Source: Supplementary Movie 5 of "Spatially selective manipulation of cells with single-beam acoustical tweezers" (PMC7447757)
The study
The authors build miniature transducers with spiral electrodes that focus an ultrasonic vortex (a central pressure node surrounded by a ring of high pressure) into a microfluidic chamber on an inverted microscope. They test what this field does to single human cells.

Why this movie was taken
It covers the case where the cells adhere slightly to the glass. The cells are MDA-MB-231 human breast cancer cells in suspension, in a PDMS chamber 38 µm high on a coated glass slide. Single panel, transmitted light, ×20 objective, no fluorescent marker; the first frames are a title card. The transducer (Tweezer 1) is driven at 47 MHz, and acoustic power is changed during the film. Four triangular marks on the transducer glass show where the vortex core is. A motorised XY stage can move the chamber relative to the vortex. Cell radius in this line is about 9 ± 3 µm; no scale bar, frame interval or playback speed is stated for this movie.

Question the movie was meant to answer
How do a targeted cell and its neighbours respond to the acoustic vortex when cells adhere slightly to the substrate?

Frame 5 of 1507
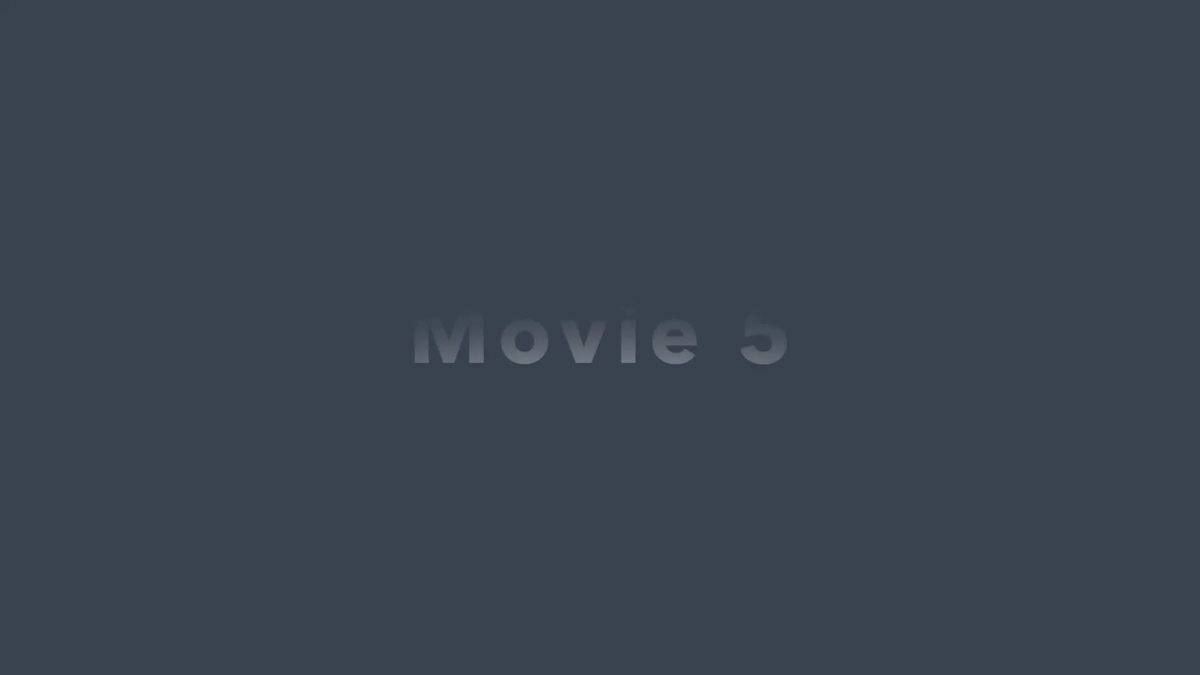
The system is a thin layer of MDA-MB-231 cells, a human breast cancer line, sitting in medium above coated glass. In suspension these cells round up because cortical actomyosin tension works against a pliable membrane. When they settle, integrins and other surface molecules can bind proteins adsorbed on the glass, and over minutes a few weak bonds may mature into actin-linked adhesions. "Slight" adhesion probably means the early stage: few bonds and little spreading.

A cell is usually a little denser and stiffer than the medium, so sound scattering off it produces a net force. For cells like these, that force points away from high pressure. A cell in the vortex core should therefore be held by the surrounding ring, while neighbours on or outside the ring should be pushed outward. The chamber, about two cell diameters high, keeps cells close to the glass, where adhesion resists this force. The experiment pits the two against each other: as power changes, a cell will move only if the acoustic force exceeds what its bonds can hold.

No cells are visible yet, only the title card, so their starting shape, attachment and position relative to the core remain unknown.

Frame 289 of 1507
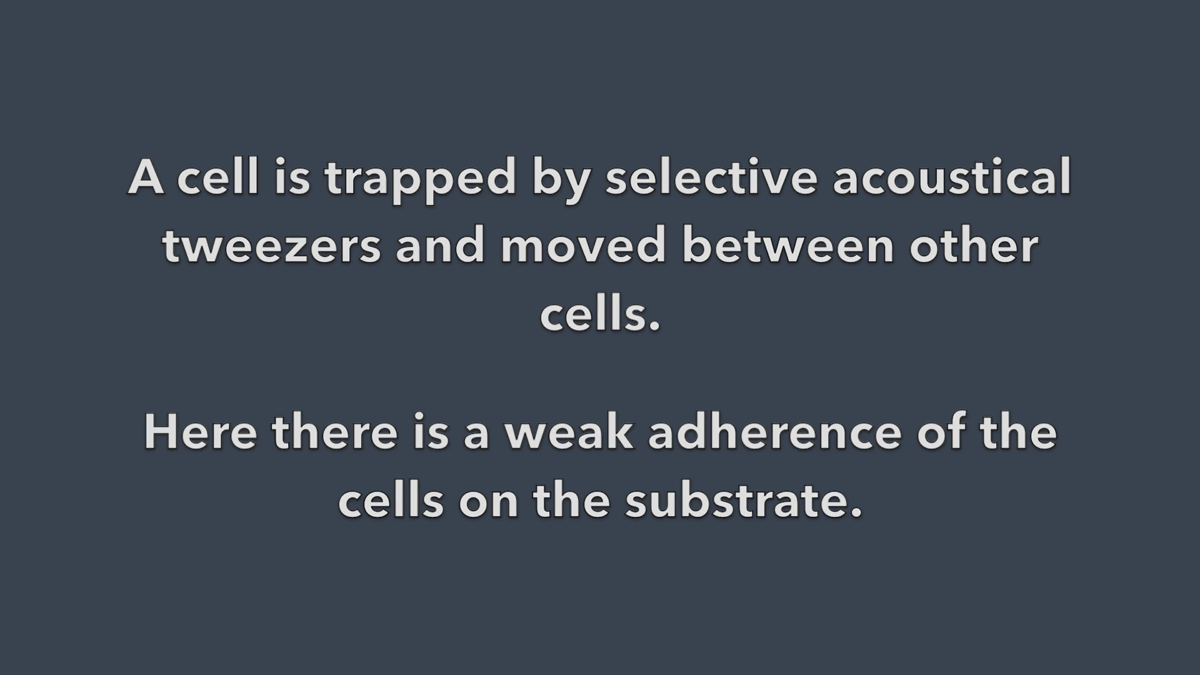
No cell has appeared yet, so the system's behaviour is still unobserved; the authors' caption only states that one cell will be trapped and carried between others while all adhere weakly to the substrate. That sets a specific test. To travel, the targeted cell must have its few bonds to the glass broken or slipped, because the stage carries the glass while the vortex stays put. Its neighbours, if the force is confined to the core and first ring, should keep their own bonds and move only with the glass.

Bond rupture depends on both force and time in other adhesion systems, so a weakly attached cell may lag, stretch or release abruptly instead of following smoothly. Adhesion could also flatter selectivity: a neighbour that stays put might be beyond the field's reach, or simply anchored against a push too weak to free it.

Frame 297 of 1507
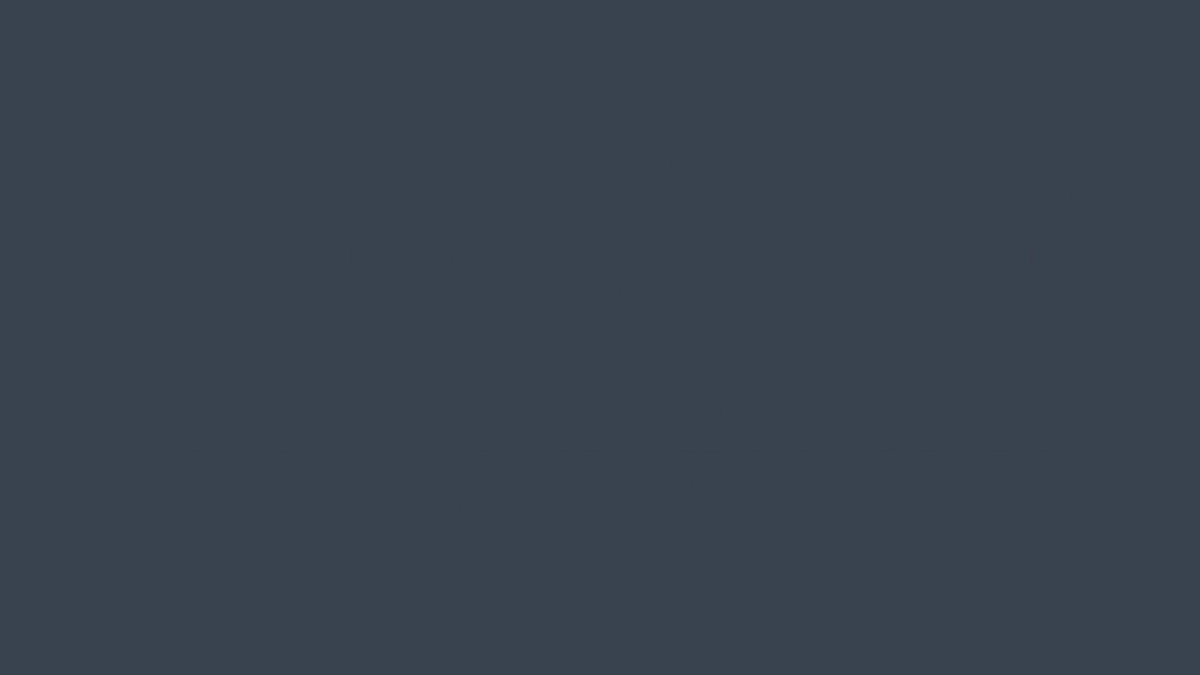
The cells have still not come into view: the caption has only faded to a blank card, so this interval adds nothing about adhesion, trapping or neighbour responses, and the expectations set out earlier remain untested.

The first footage will matter because it gives the baseline. Rounded cells with smooth edges would fit a few early bonds beneath a tense cortex, whereas flattened cells or cells with protrusions would mean adhesion has already recruited actin and would probably resist the vortex much more strongly. It will also matter whether the sound is already on when the cells appear, since a cell sitting at the core could have been drawn there or could simply have settled there. Only a displacement relative to neighbours fixed on the glass would separate trapping from carriage by the stage.

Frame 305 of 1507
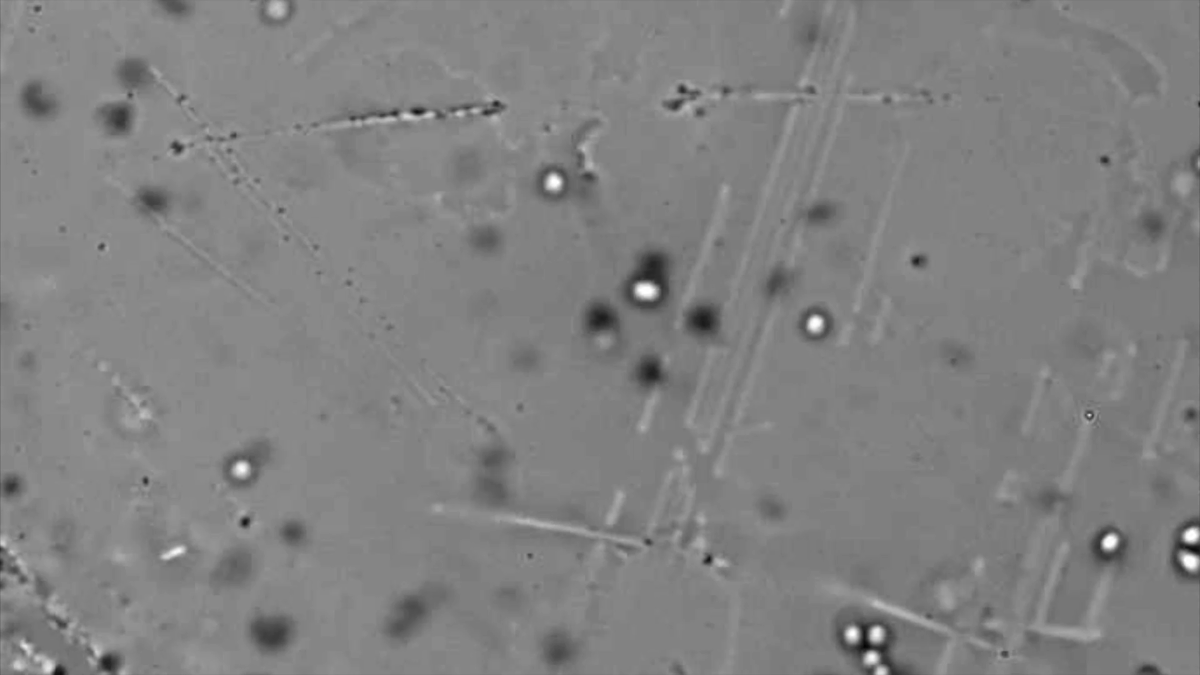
The cells are now visible, and they are still in the rounded state. Each bright one acts as a small lens with a dark, smooth rim and shows no lamellipodia or flattened skirt, so cortical tension probably still dominates and adhesion is likely limited to a few early bonds. That favours detachment by a modest force, although bond strength cannot be read from shape.

Most cells sit alone, but some touch in a pair and a small cluster. MDA-MB-231 cells generally lack E-cadherin, so these contacts may reflect incomplete dissociation or settling side by side.

The four marks frame a core with no obvious cell at its centre. The nearest cell lies just inside one mark, off-centre and slightly oval, which could mean mild deformation, or simply overlap with the mark's shadow. If the sound is on, it has not centred this cell; if off, this is the resting baseline. A single view cannot distinguish them.

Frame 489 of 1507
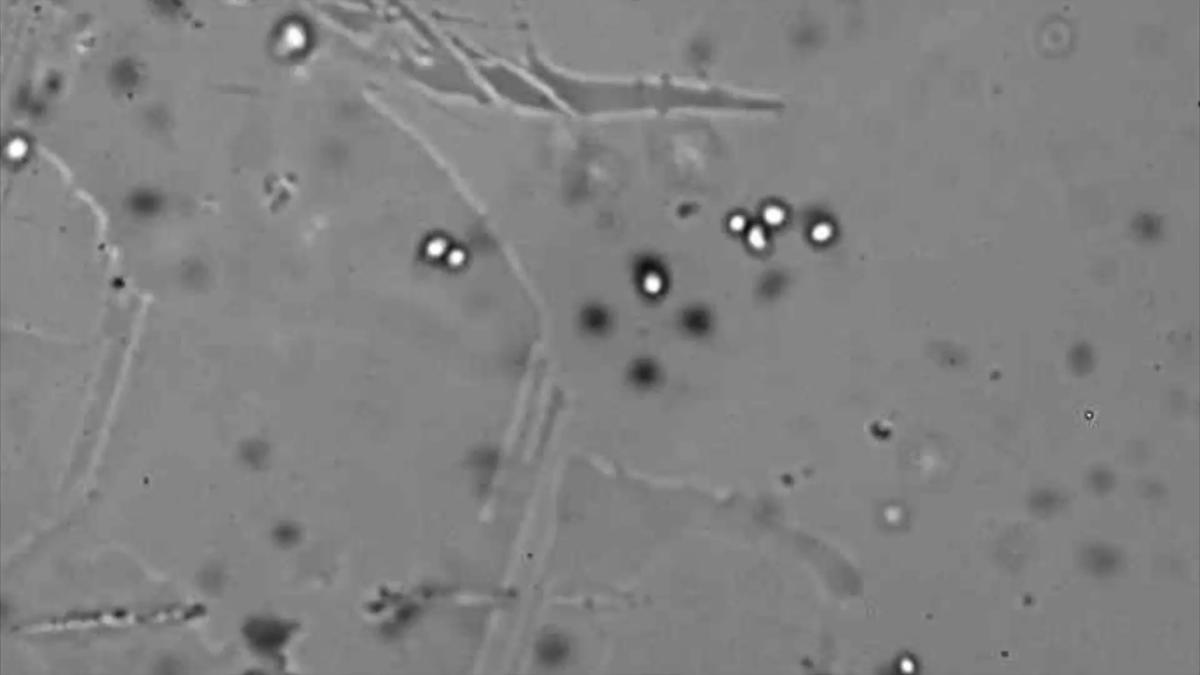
The vortex is holding the targeted cell against the moving chamber. As the glass starts to slide, the cell goes with it for roughly half a diameter, then falls behind and returns toward its starting place while scratches in the coating keep sweeping past for many cell diameters: first quickly, then with a brief reversal, then sideways. Any bonds it had must have ruptured or slipped. That early lag could be the last contacts giving way, or simply drag before the trap balances it. The earlier uncertainty is resolved: this cell is trapped, and the effective core probably sits off the marks' centre. Later offsets, up to about a diameter overall, do not follow the glass's direction, so they are not clear evidence of adhesive drag.

Its initially oval outline turns, becomes rounder, then looks slightly elongated again, possibly through overlap with the mark.

The neighbouring pair and cluster keep their spacing to each other and to the scratches, even as the target ends up between them. That fits a localised force, but loose settled cells could also ride with the chamber's fluid, so their adhesion remains unproven.

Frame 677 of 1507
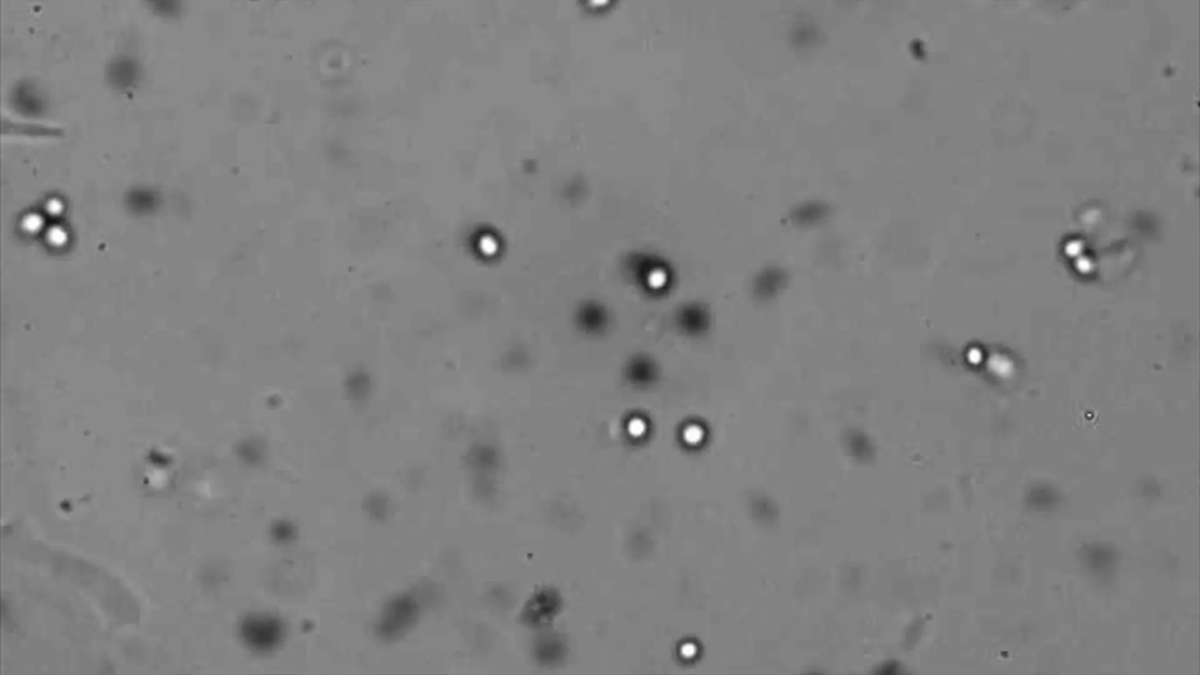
The vortex keeps its target while the glass slides beneath it, first one way, then fast sideways past the scratch tip, then slowly, but it now clearly acts on neighbours too. The single cell beside the cluster first travels with the glass, then breaks step: it rounds the target at a nearly constant distance, about six cell diameters, and stays there while the glass slides sideways past it. Near the end it moves off with the glass again, so this hold is brief. An outer pressure valley or streaming could explain it. In a related spiral tweezer the secondary rings were designed to be too weak to trap [PMC6461452], so a weak hold on a loosely bound cell is the most that should be inferred. Another lone cell is deflected outward as it passes. My earlier reading of a force confined to the core was therefore too narrow.

The original pair keeps its place relative to the scratches while in view, so it shows no response. The three-cell cluster turns as it passes two to three diameters from the target, stays intact, and slips about one cell diameter along the glass. Its cell–cell contacts thus outlast its grip on the substrate. Weak adhesion evidently varies between cells, and selectivity depends on both distance and attachment.

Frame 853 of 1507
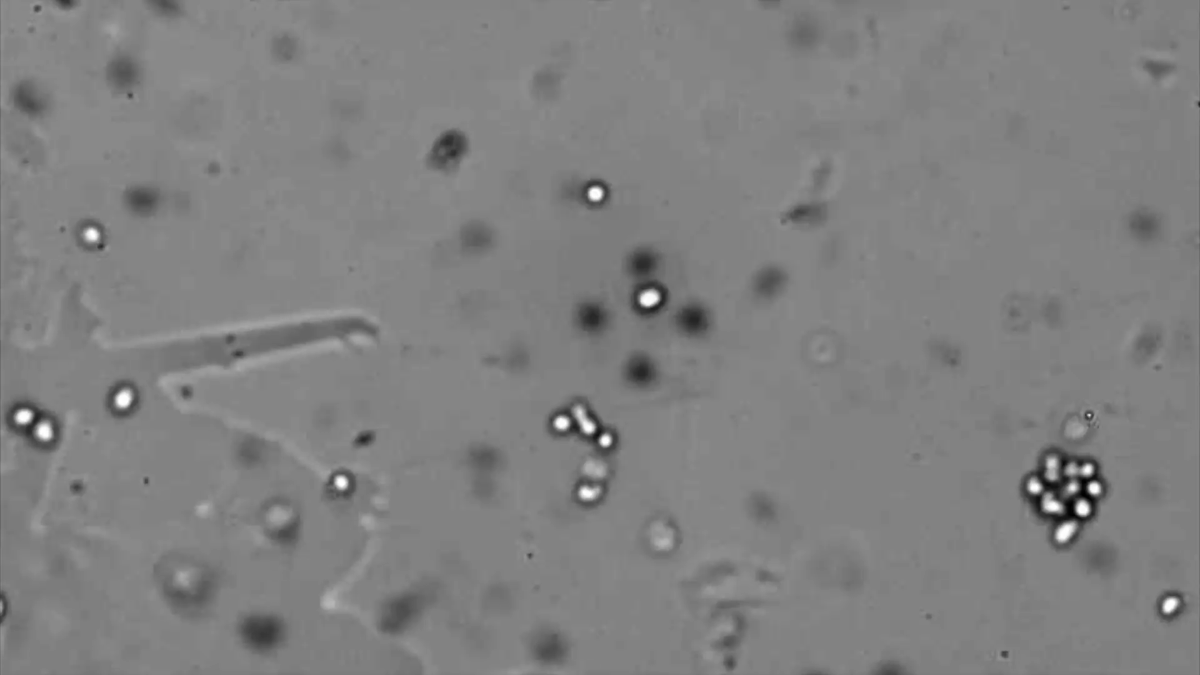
The trapped cell is now carried through the gap between neighbours A and B, which is only about one cell diameter wide. The glass brings A and B past the vortex, and they keep their spacing and travel with the substrate throughout. The target overlaps or brushes A, then recovers. It is not exchanged for A: the cell that leaves beside B still carries the small pale body that A had before, and the cell left in the core keeps the target's oval outline.

A, B and a third lone cell, which passes about two diameters away, show no clear slip as they cross the ring region. Their bonds probably out-pull the outward acoustic force, although reduced power would give the same result. The cell earlier held at about six diameters now leaves with the glass, slipping sideways by roughly one diameter, so any outer trap is weak.

The target settles nearer the centre of the marks, and its oval outline points in changing directions, probably because the loosely held cell turns. A newly arrived chain stays in one piece but bends: its core-facing end slips outward by nearly a cell diameter while its far end keeps pace with the glass. The large cluster, much farther off, moves with the glass.

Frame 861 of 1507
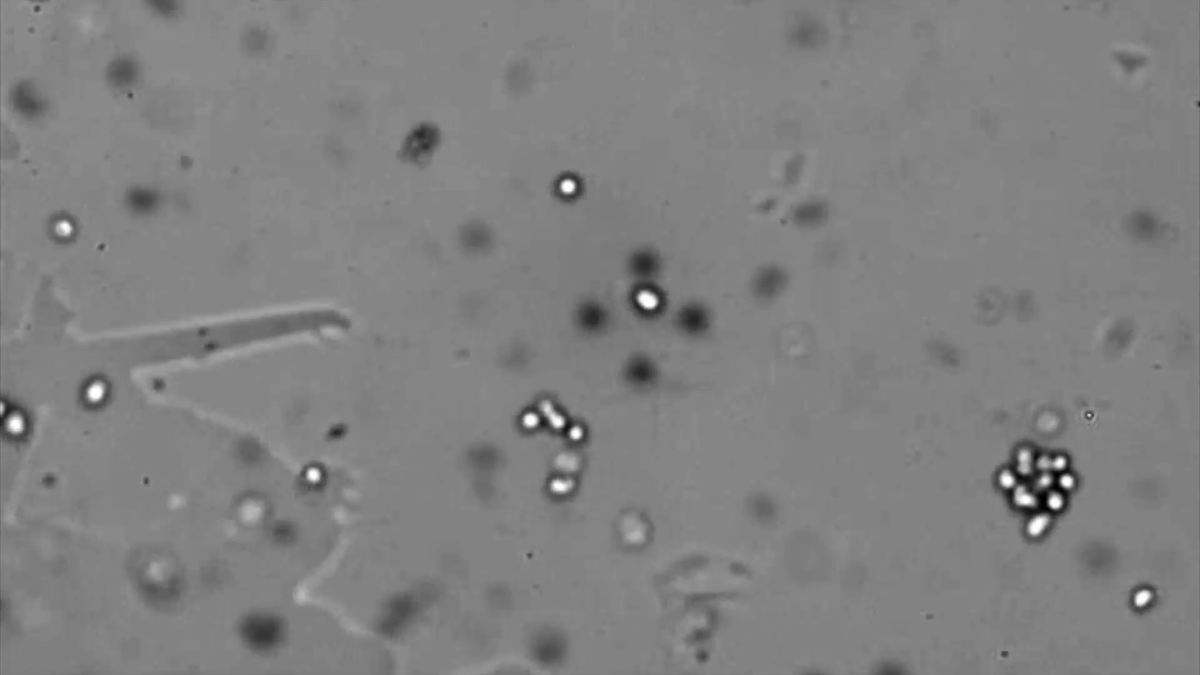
The vortex keeps its grip as the glass, after a brief pause, starts sliding again and moves about one cell diameter. The target stays almost fixed among the marks, so adhesion has not re-anchored it during the pause. Few new bonds could form that quickly, and any that did were too weak to drag it along.

The target's slightly oval outline appears to turn, from one tilt through upright to the opposite tilt. Angular momentum from the vortex, or shear as the glass slides beneath it, could probably rotate a loosely held cell, but a small change in shape or tilt could look the same.

The lone cell near the core, the scattered neighbours and the large cluster all move with the scratches. In the chain, the cells nearest the core may slip outward by a small fraction of a diameter while their neighbours keep pace with the glass. That would fit local radiation force bending a weakly anchored end, but the shift is barely resolvable.

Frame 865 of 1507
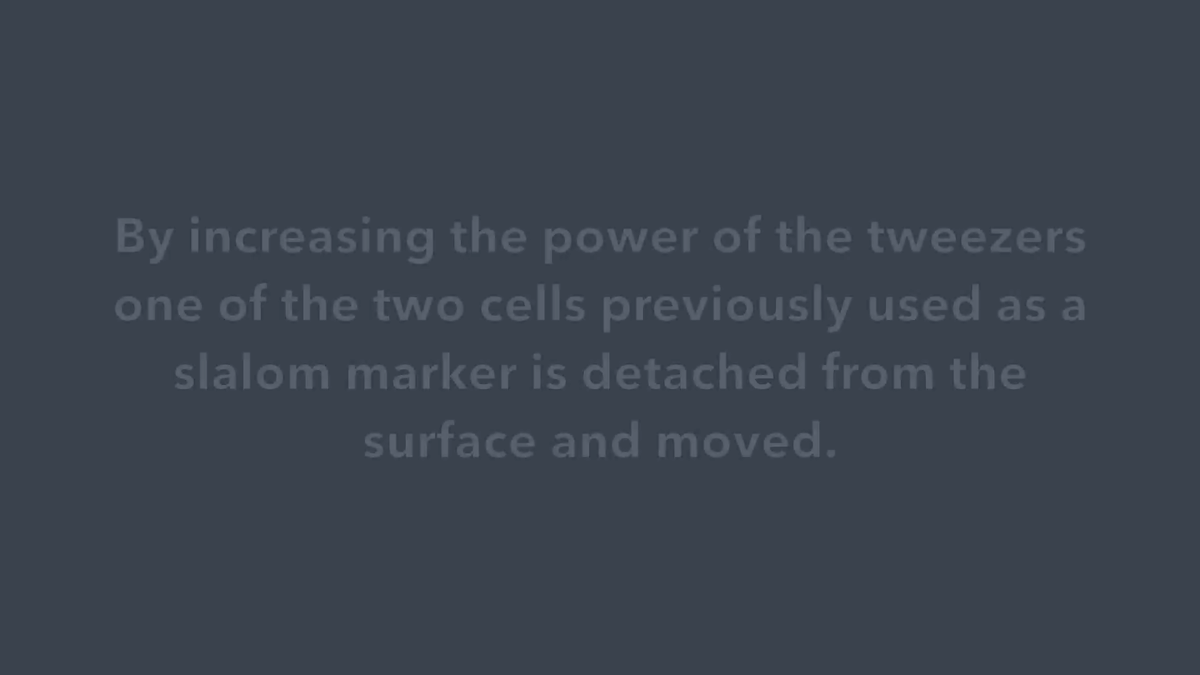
No cells are in view: footage has cut to a caption, so neither detachment nor the first target's fate has been seen. The authors state that raising the power frees one of the two "slalom marker" cells, presumably A or B. If so, that supports the earlier reading that adhesion kept these cells on the glass, since the weaker field did not free them; they were not simply beyond its reach or riding loosely with the fluid.

Radiation force rises with acoustic power, so more power should load each bond harder. In other adhesion systems, losing one bond shifts load onto the rest, and release can be abrupt. A freed marker should stop following the scratches and stay with the vortex. A sudden jump would suggest cooperative bond failure, while gradual slip would suggest bonds breaking and re-forming. Stronger outer rings or streaming could also disturb neighbours, reducing selectivity.

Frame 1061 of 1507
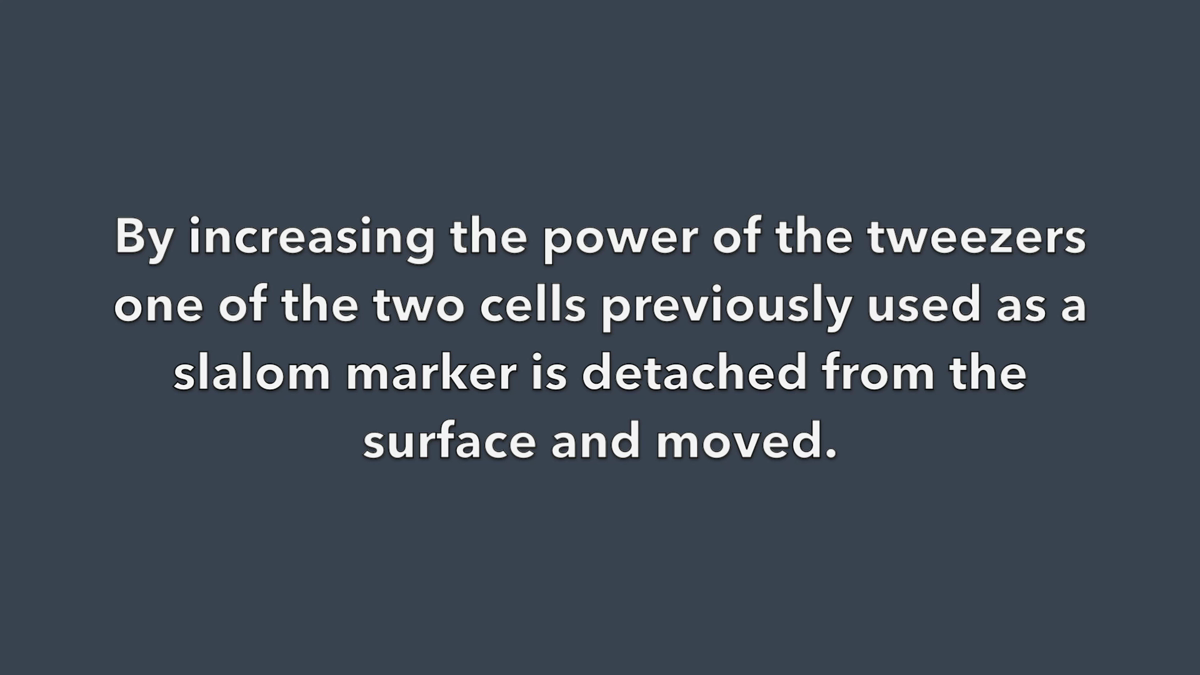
The cells remain out of sight behind the same caption, so there is no new evidence about detachment, and the time passing on the card cannot be read as time the cells spent under sound or on the glass. That gap matters: in other adherent cells, contacts can strengthen within minutes as integrins cluster and link to actin, so the marker cell may return more firmly attached than when it was passed.

My last note took the caption's claim too readily as support for adhesion holding A and B. When they were passed, they lay beside a core already occupied by the target, whereas a cell placed at an empty core would feel a differently directed force. To credit power alone, the marker should first stay with the scratches at low power, then leave them at the same position once power rises. A round outline after release would suggest its cortex survived, though not that it is unharmed.

